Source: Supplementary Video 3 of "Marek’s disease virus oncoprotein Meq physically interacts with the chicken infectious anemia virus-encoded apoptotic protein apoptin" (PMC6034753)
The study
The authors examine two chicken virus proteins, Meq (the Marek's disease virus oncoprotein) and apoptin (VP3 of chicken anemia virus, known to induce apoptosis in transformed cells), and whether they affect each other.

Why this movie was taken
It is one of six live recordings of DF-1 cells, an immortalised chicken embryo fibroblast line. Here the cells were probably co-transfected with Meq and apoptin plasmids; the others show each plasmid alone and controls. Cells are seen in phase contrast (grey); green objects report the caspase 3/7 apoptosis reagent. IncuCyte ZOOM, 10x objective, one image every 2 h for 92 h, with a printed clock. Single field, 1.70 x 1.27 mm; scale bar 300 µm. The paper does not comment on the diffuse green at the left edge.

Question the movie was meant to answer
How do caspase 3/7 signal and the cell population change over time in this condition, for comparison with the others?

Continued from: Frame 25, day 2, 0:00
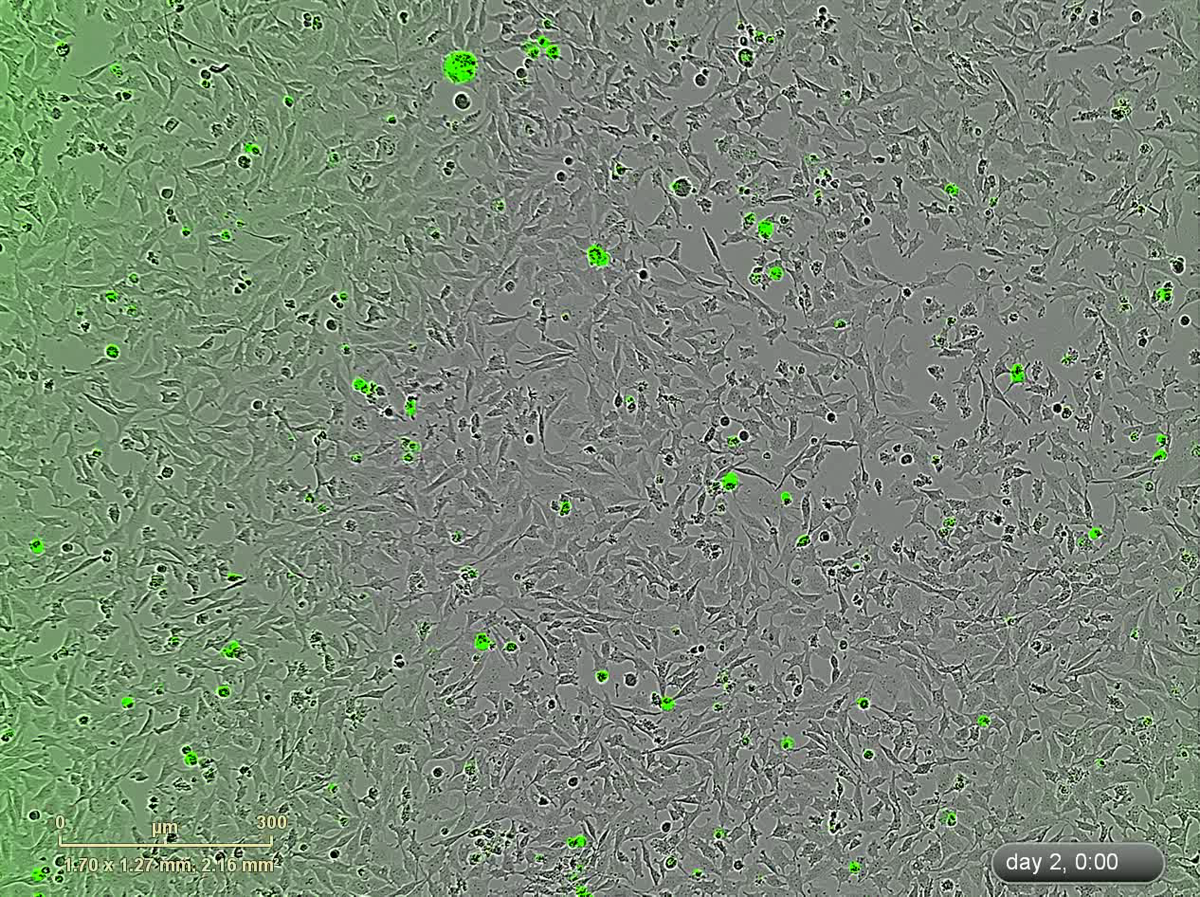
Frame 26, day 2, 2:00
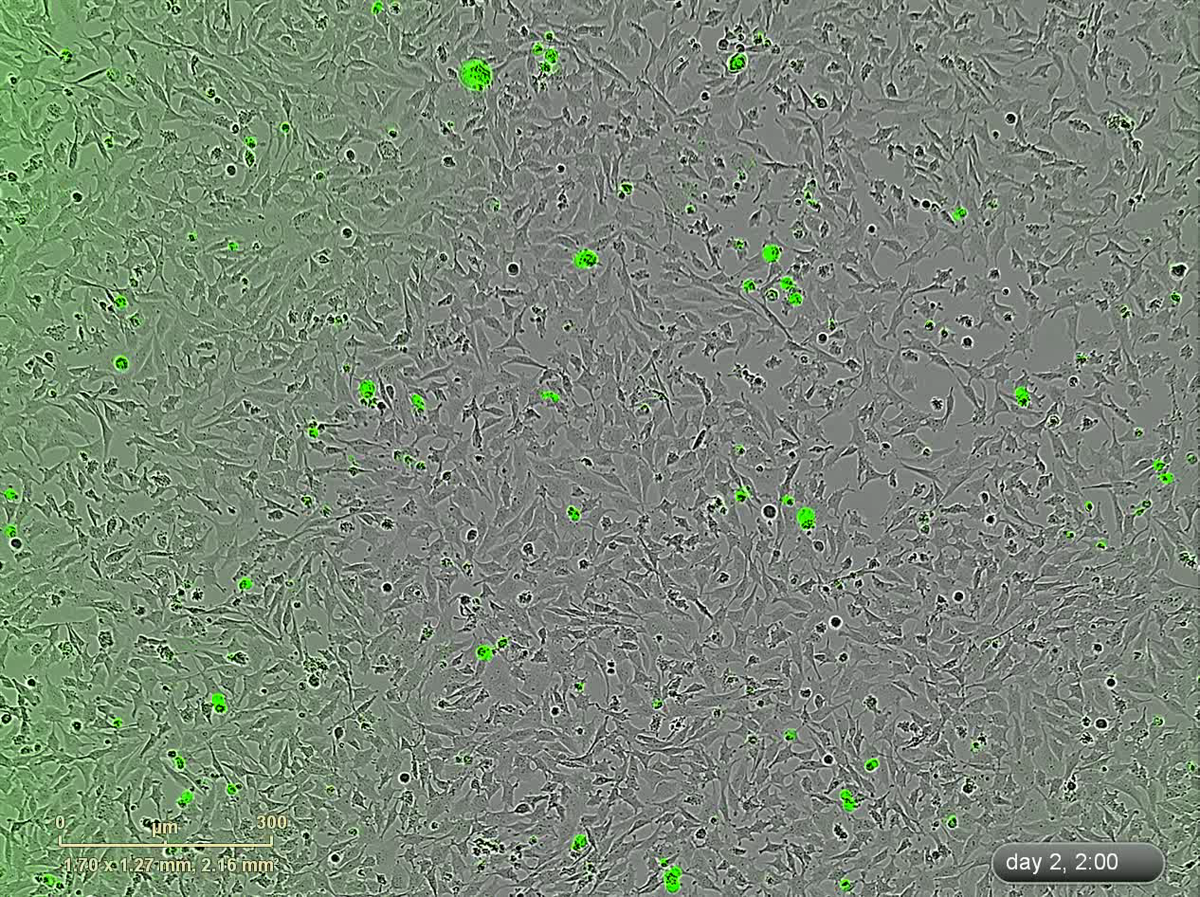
Individual DF-1 deaths advance out of step within a sheet that is still closing. Right of centre, a dark, partly caspase 3/7-positive cell probably becomes the large, bright, lobed body now nearby, so blebbing and dye accumulation may have run mostly within two hours. Beside it, a previously bright cluster has shrunk and dimmed. Farther up, one strong positive beside a faint lobed cluster becomes three bright bodies, either neighbours dying in turn or one mass fragmenting.

A large, round, barely positive cell in the upper centre is replaced by faint scattered specks. Rupture would fit, but detachment would also remove it. The big speckled body near the top stays intact, which argues against rapid lysis there.

Positives remain a scattered minority. Spread fibroblasts narrow the gap right of centre, with fewer knobbly cells left in it, so crawling and flattening could account for this small gain without division. Visible positives do not count all losses or births, so two hours cannot show whether these balance.

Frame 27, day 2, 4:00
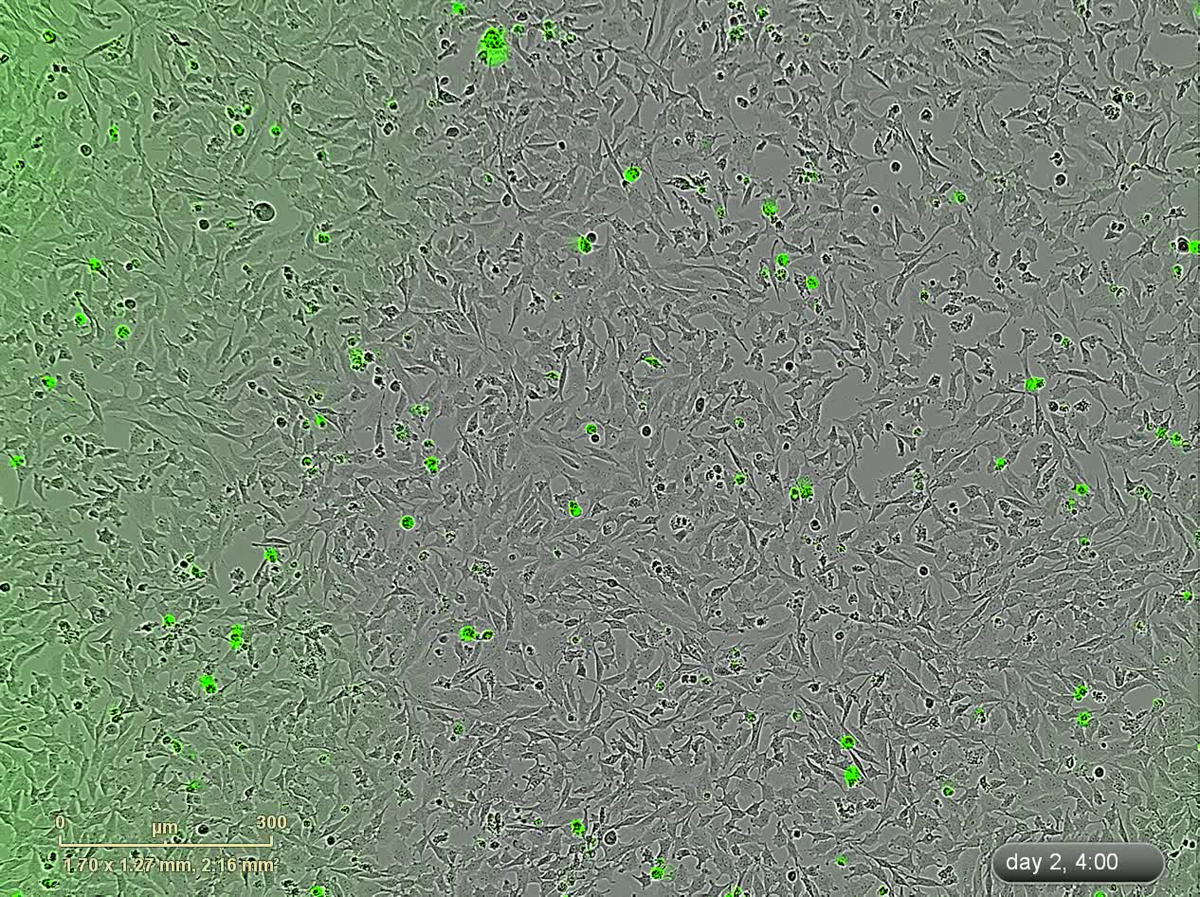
Several of the oldest apoptotic DF-1 bodies now seem to be loosening, while new cells enter caspase-driven death and the sheet around them barely changes. The large speckled body near the top, stable for several hours, loses its round outline and gains a hazy flank. The upper-centre blebbing cell becomes smaller and ragged, with a faint plume to one side. The bright lobed body right of centre has probably become a dimmer cluster with radiating streaks. Failing membranes that leak dye-bound DNA would explain all three, as expected in secondary necrosis without phagocytes. But the whole field jumps about 30 µm at this image, so loosely attached material moving during exposure is at least as likely to have smeared the signal.

A smooth, round caspase 3/7-positive cell appears left of centre, and another bright one in the upper centre, so deaths continue to start independently. Positives remain a scattered minority without a clear rise. Spread cells keep rearranging, and most gaps are now nearly closed; the few that persist toward the right leave the culture little room to gain cover, so further growth would have to show as crowding.

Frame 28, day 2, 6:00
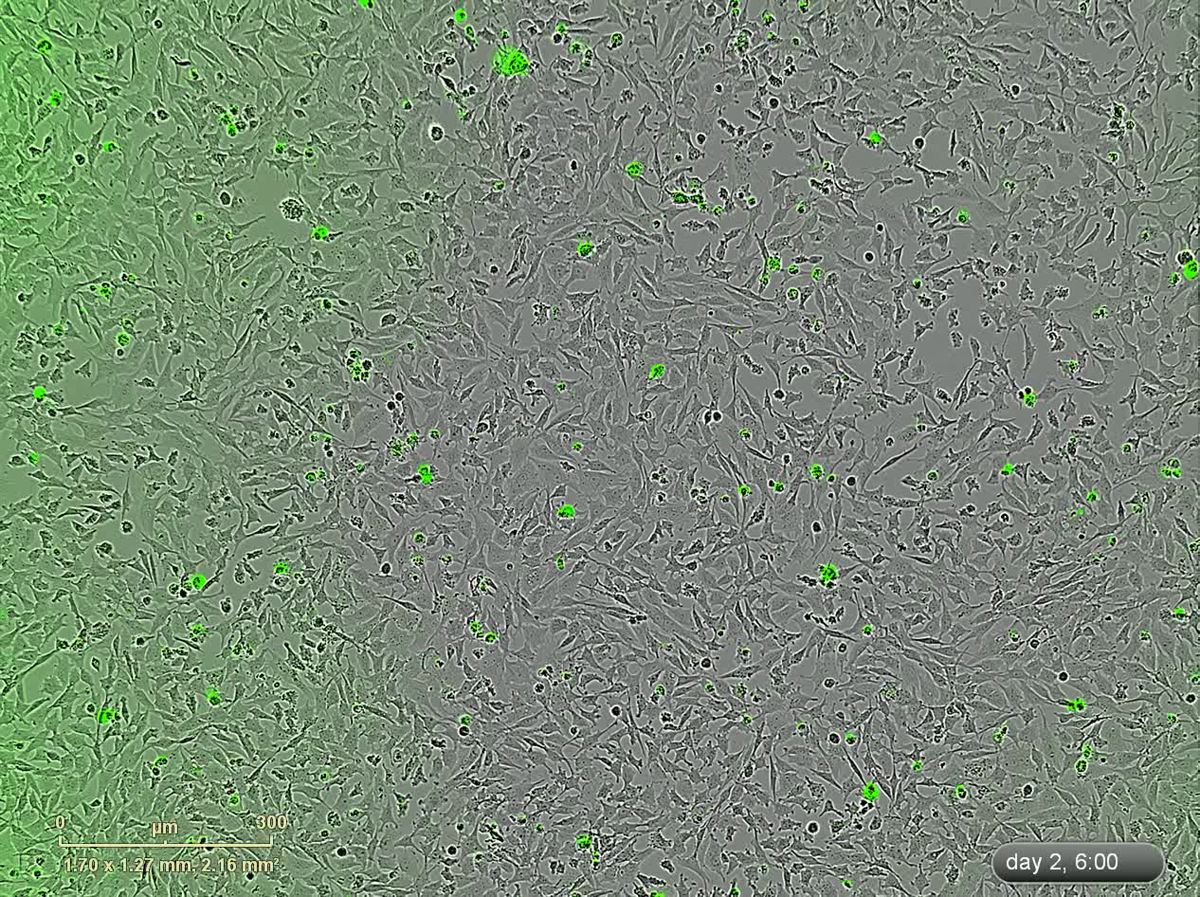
Apoptotic DF-1 cells keep turning over in a nearly closed sheet, and caspase 3/7 signals are now the most numerous so far, up by about a third in two hours, although fragments inflate the count. The smooth positive cell seen left of centre last time is gone as a bright body, with only faint lobed signals near its position. It probably fragmented or detached within two hours. Below the sheet's centre, a positive pair shrinks and dims.

A large, round, caspase-negative cell in the upper left is probably now the knobbly body beside its old position. If so, blebbing began before the reporter was detectable, or death there is not caspase-driven. Right of the centre, a bright lobed cluster with unlabelled fragments now lies where spread cells were, from rapid local death or drifting remains; another lobed body in the lower right was already bright two hours earlier and has only moved.

The plume and streaks that could have been leaking dye have largely gone from two bodies, which look compact again, favouring loose material moving; the top body, though, remains ragged and fringed.

Positives stay a scattered minority, and a few gaps toward the right persist.

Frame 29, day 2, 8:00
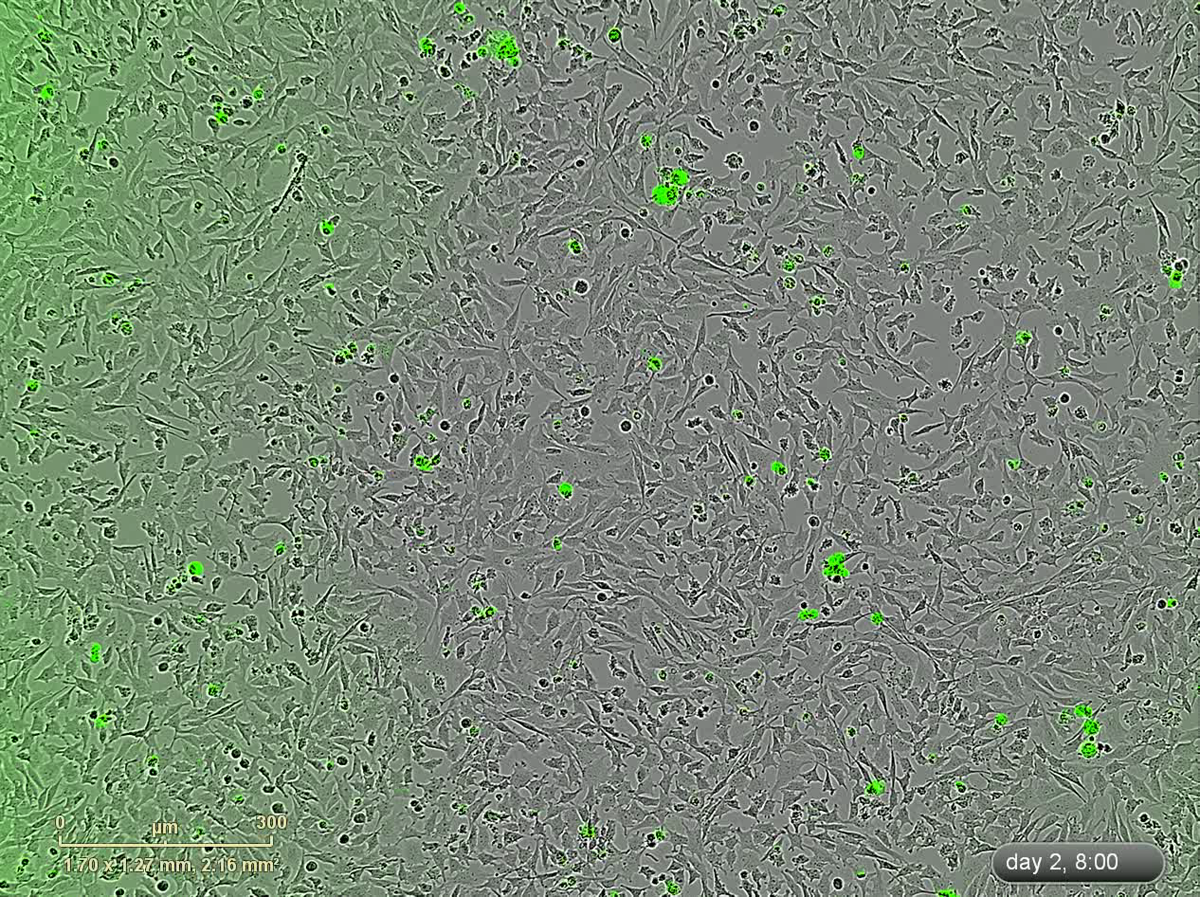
The apoptotic DF-1 cells keep advancing through execution in a sheet that is now almost closed. In the upper centre, a row of partly caspase 3/7-positive bodies gives way to two large, intensely bright ones with smaller fragments alongside. Such a rise within two hours fits neighbours completing caspase activation together, with more dye binding DNA exposed in swelling or condensed nuclei, although loose bodies may also have aggregated. Right of the sheet's centre, a lobed cluster enlarges, and the lower-right group becomes three bright bodies, so the brightest signals may each represent several cells.

The ragged body near the top loosens into separate clumps, supporting dispersal of a dead mass. The knobbly, caspase-negative body in the upper left is gone without leaving a bright signal; a long, dark, beaded strand now lies across its former place, with a small knobbly remnant beside it. It may have stretched out, broken up or detached, and caspase-driven death there remains unproven.

A new large, round, caspase-negative cell in the upper centre could be dividing or starting to die. Spread fibroblasts keep rearranging and pack more closely, with slightly more short, dark cells among them, so the population is probably still growing although cover no longer rises. Positives remain a scattered minority.

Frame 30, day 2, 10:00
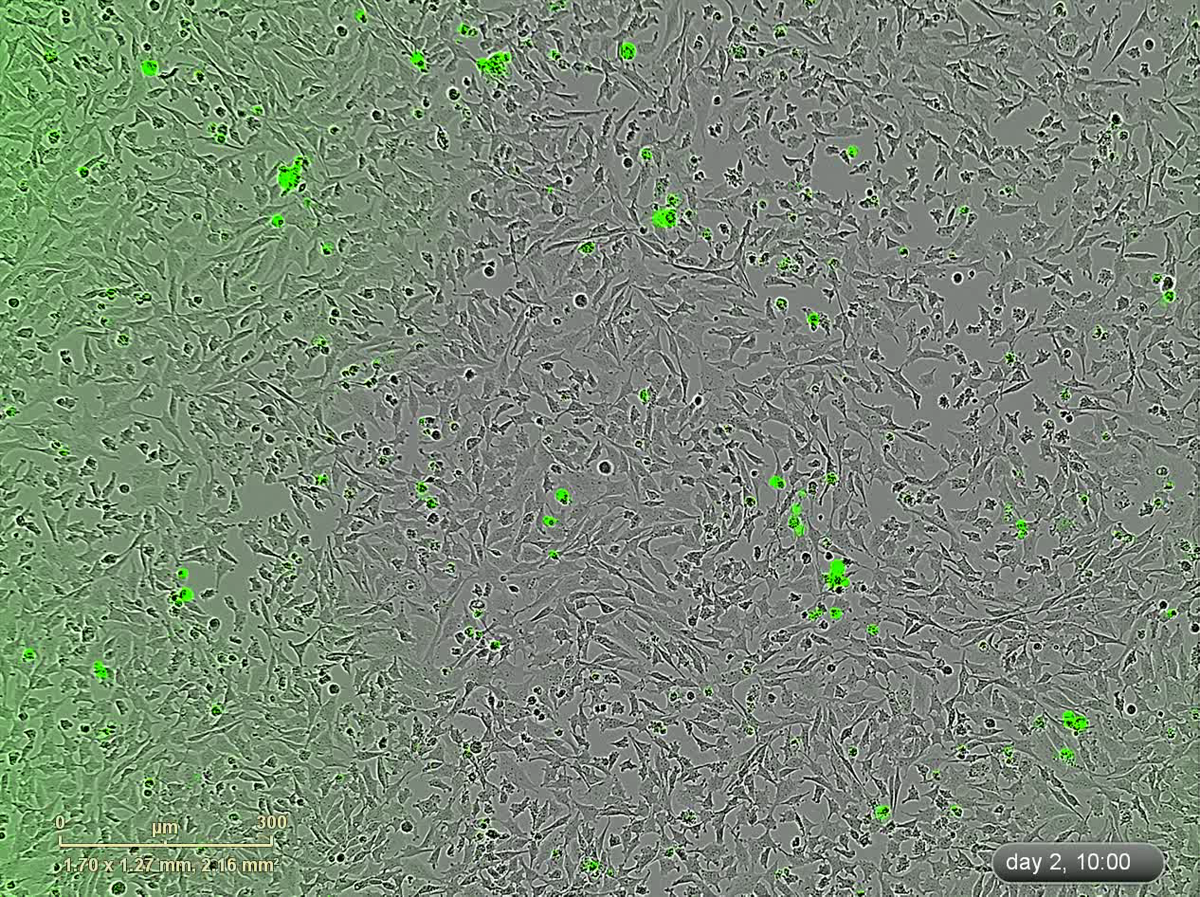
The DF-1 population keeps losing single cells to caspase-driven death while the sheet becomes more crowded. On the upper left, the long, dark, beaded and largely caspase 3/7-negative strand gives way to a bright lobed mass at nearly the same place. With the large round cell and then the knobbly body seen there over the preceding hours, this could be one large cell that rounded, contracted and only then activated detectable caspase, although several loose bodies could have gathered instead. Farther toward the upper left corner, a smooth positive cell is newly bright.

Of the two intense bodies in the upper centre, one remains bright, surrounded by small dim fragments, so the other probably broke up or detached; the positive pair left of centre also dims.

The large, round, caspase-negative cell in the upper centre appears to persist, making ordinary mitosis less likely and arrest, detachment or early death more so. Spread cells rearrange, and more of them look short and dark than two hours ago. A bare gap widens on the left, probably through retraction or local loss, although most of the field stays covered.

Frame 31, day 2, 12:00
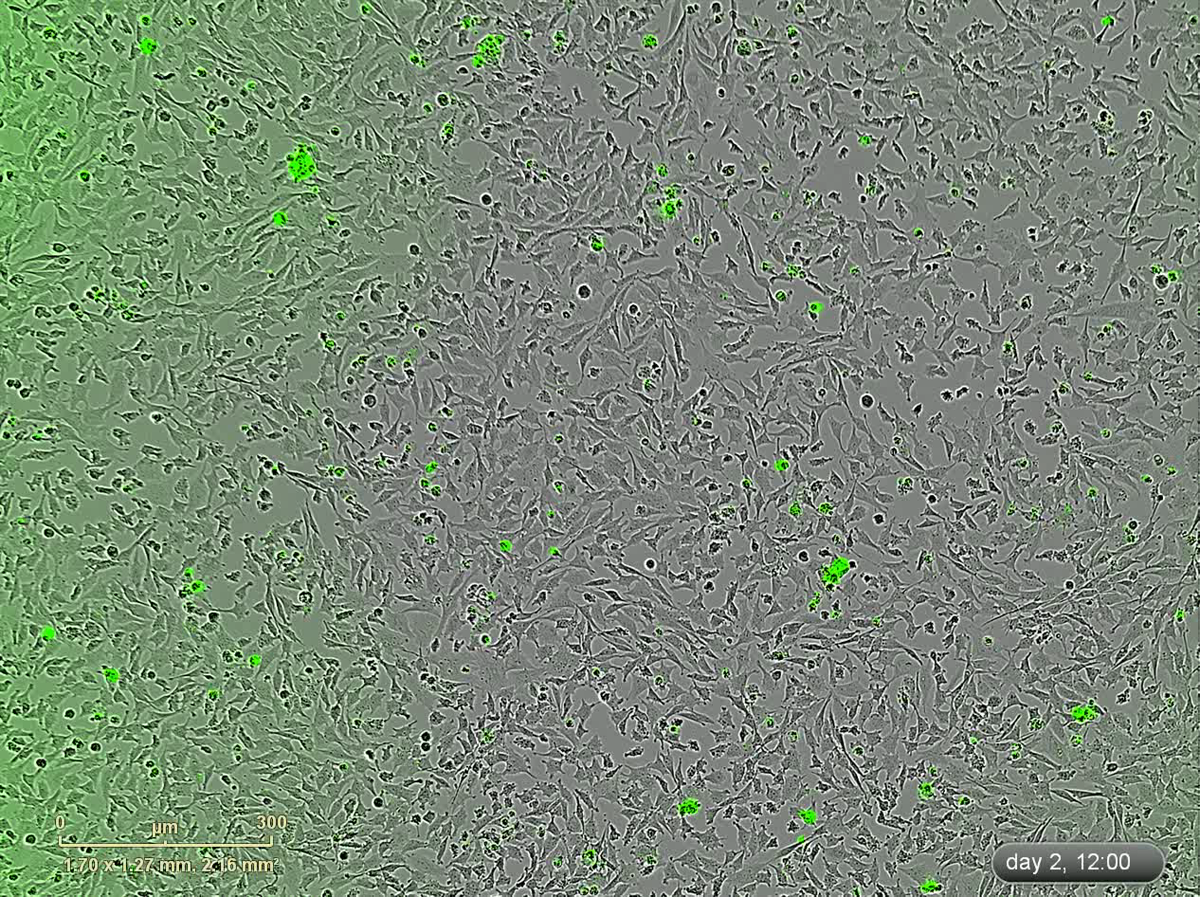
Caspase-driven death keeps starting in new DF-1 cells as older bodies fragment, so the visible signal turns over rather than builds up. Near the bottom of the sheet, a dark, knobbly cell or cluster with almost no caspase 3/7 signal probably becomes the bright lobed mass now at nearly the same place. Another mass, farther along the bottom, lights up without a clear precursor. This again suggests that blebbing can precede detectable reporter.

The lobed mass in the upper left rounds into a speckled body 40–50 µm across, much as the body near the top did earlier. That recurrence suggests a shared late stage, either swelling of dying material or clumping of apoptotic bodies from several cells. The remaining intense body in the upper centre breaks into dim fragments, and the chain right of centre shrinks, whereas the bright cluster below it persists.

The large, round, caspase-negative cell in the upper centre persists for another two hours, further weakening ordinary mitosis. Elsewhere the sheet is both crowding and beginning to compact: more cells are short and dark-edged, and cover stays level. The untreated well is already further along the same path, so neither viral protein is needed to explain it.

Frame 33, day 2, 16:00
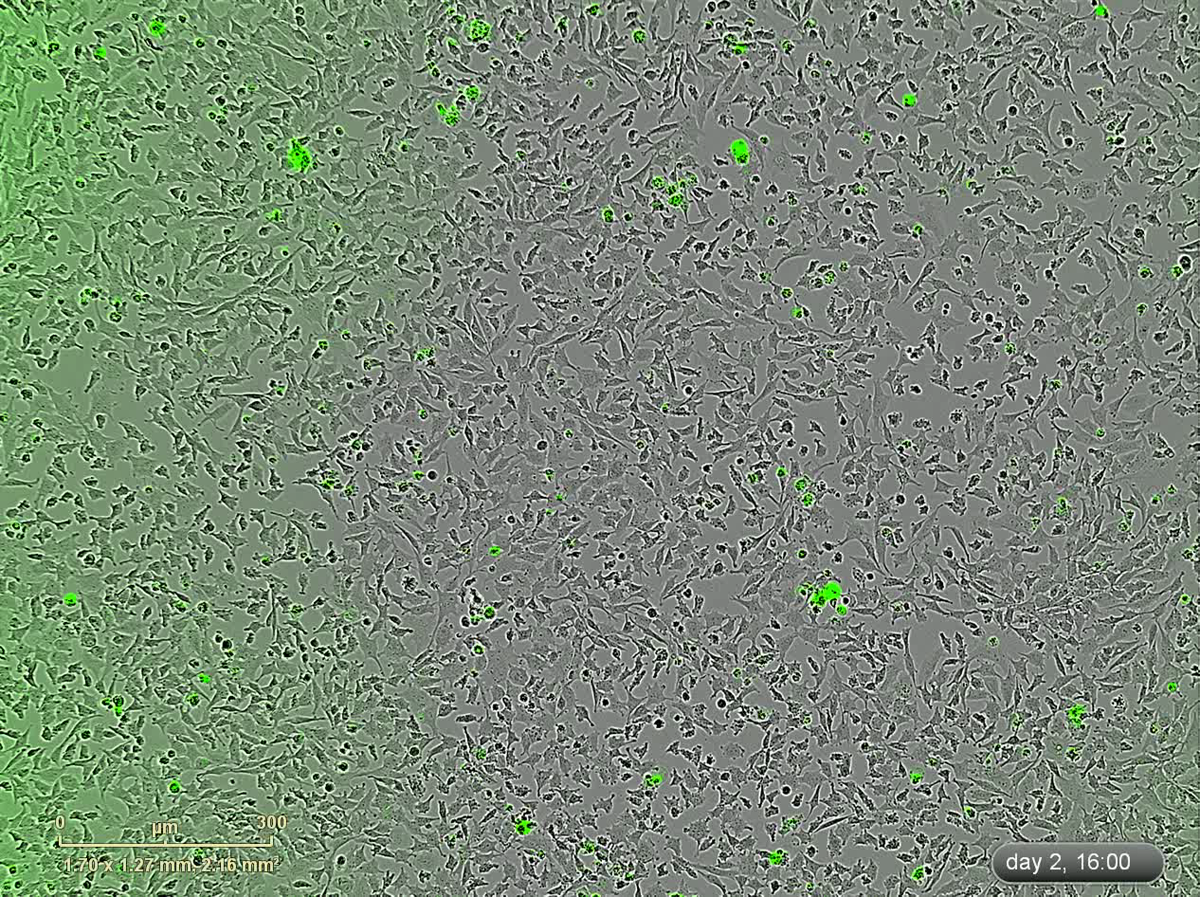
The DF-1 sheet now visibly pulls in: many fibroblasts shorten and retract without a rise in caspase 3/7 signal, continuing a compaction that was already building over the preceding hours. In the centre, long aligned spindles are stubbier by 14:00, and by 16:00 many are compact, spiky or polygonal cells with narrow slits between them. Because this affects mostly negative cells across the field, a shared stress is likelier than independent apoptosis. The untreated well, which shows almost no caspase signal, compacts in the same way and earlier, so early apoptin toxicity is not needed. Crowding with nutrient depletion or acidification would fit, since the densest cultures would exhaust their medium first. The bare fraction of the field hardly changes, so cells are getting smaller and more numerous rather than being lost.

Individual deaths continue. In the upper centre, a small positive cell seen at 14:00 becomes a large bright body by 16:00, whereas the cluster right of centre persists and the two bright masses near the bottom fade or break up. The large, round, caspase-negative cell in the upper centre is gone by 14:00 without a bright remnant, so detachment or delayed division fits better than visible caspase-driven death.

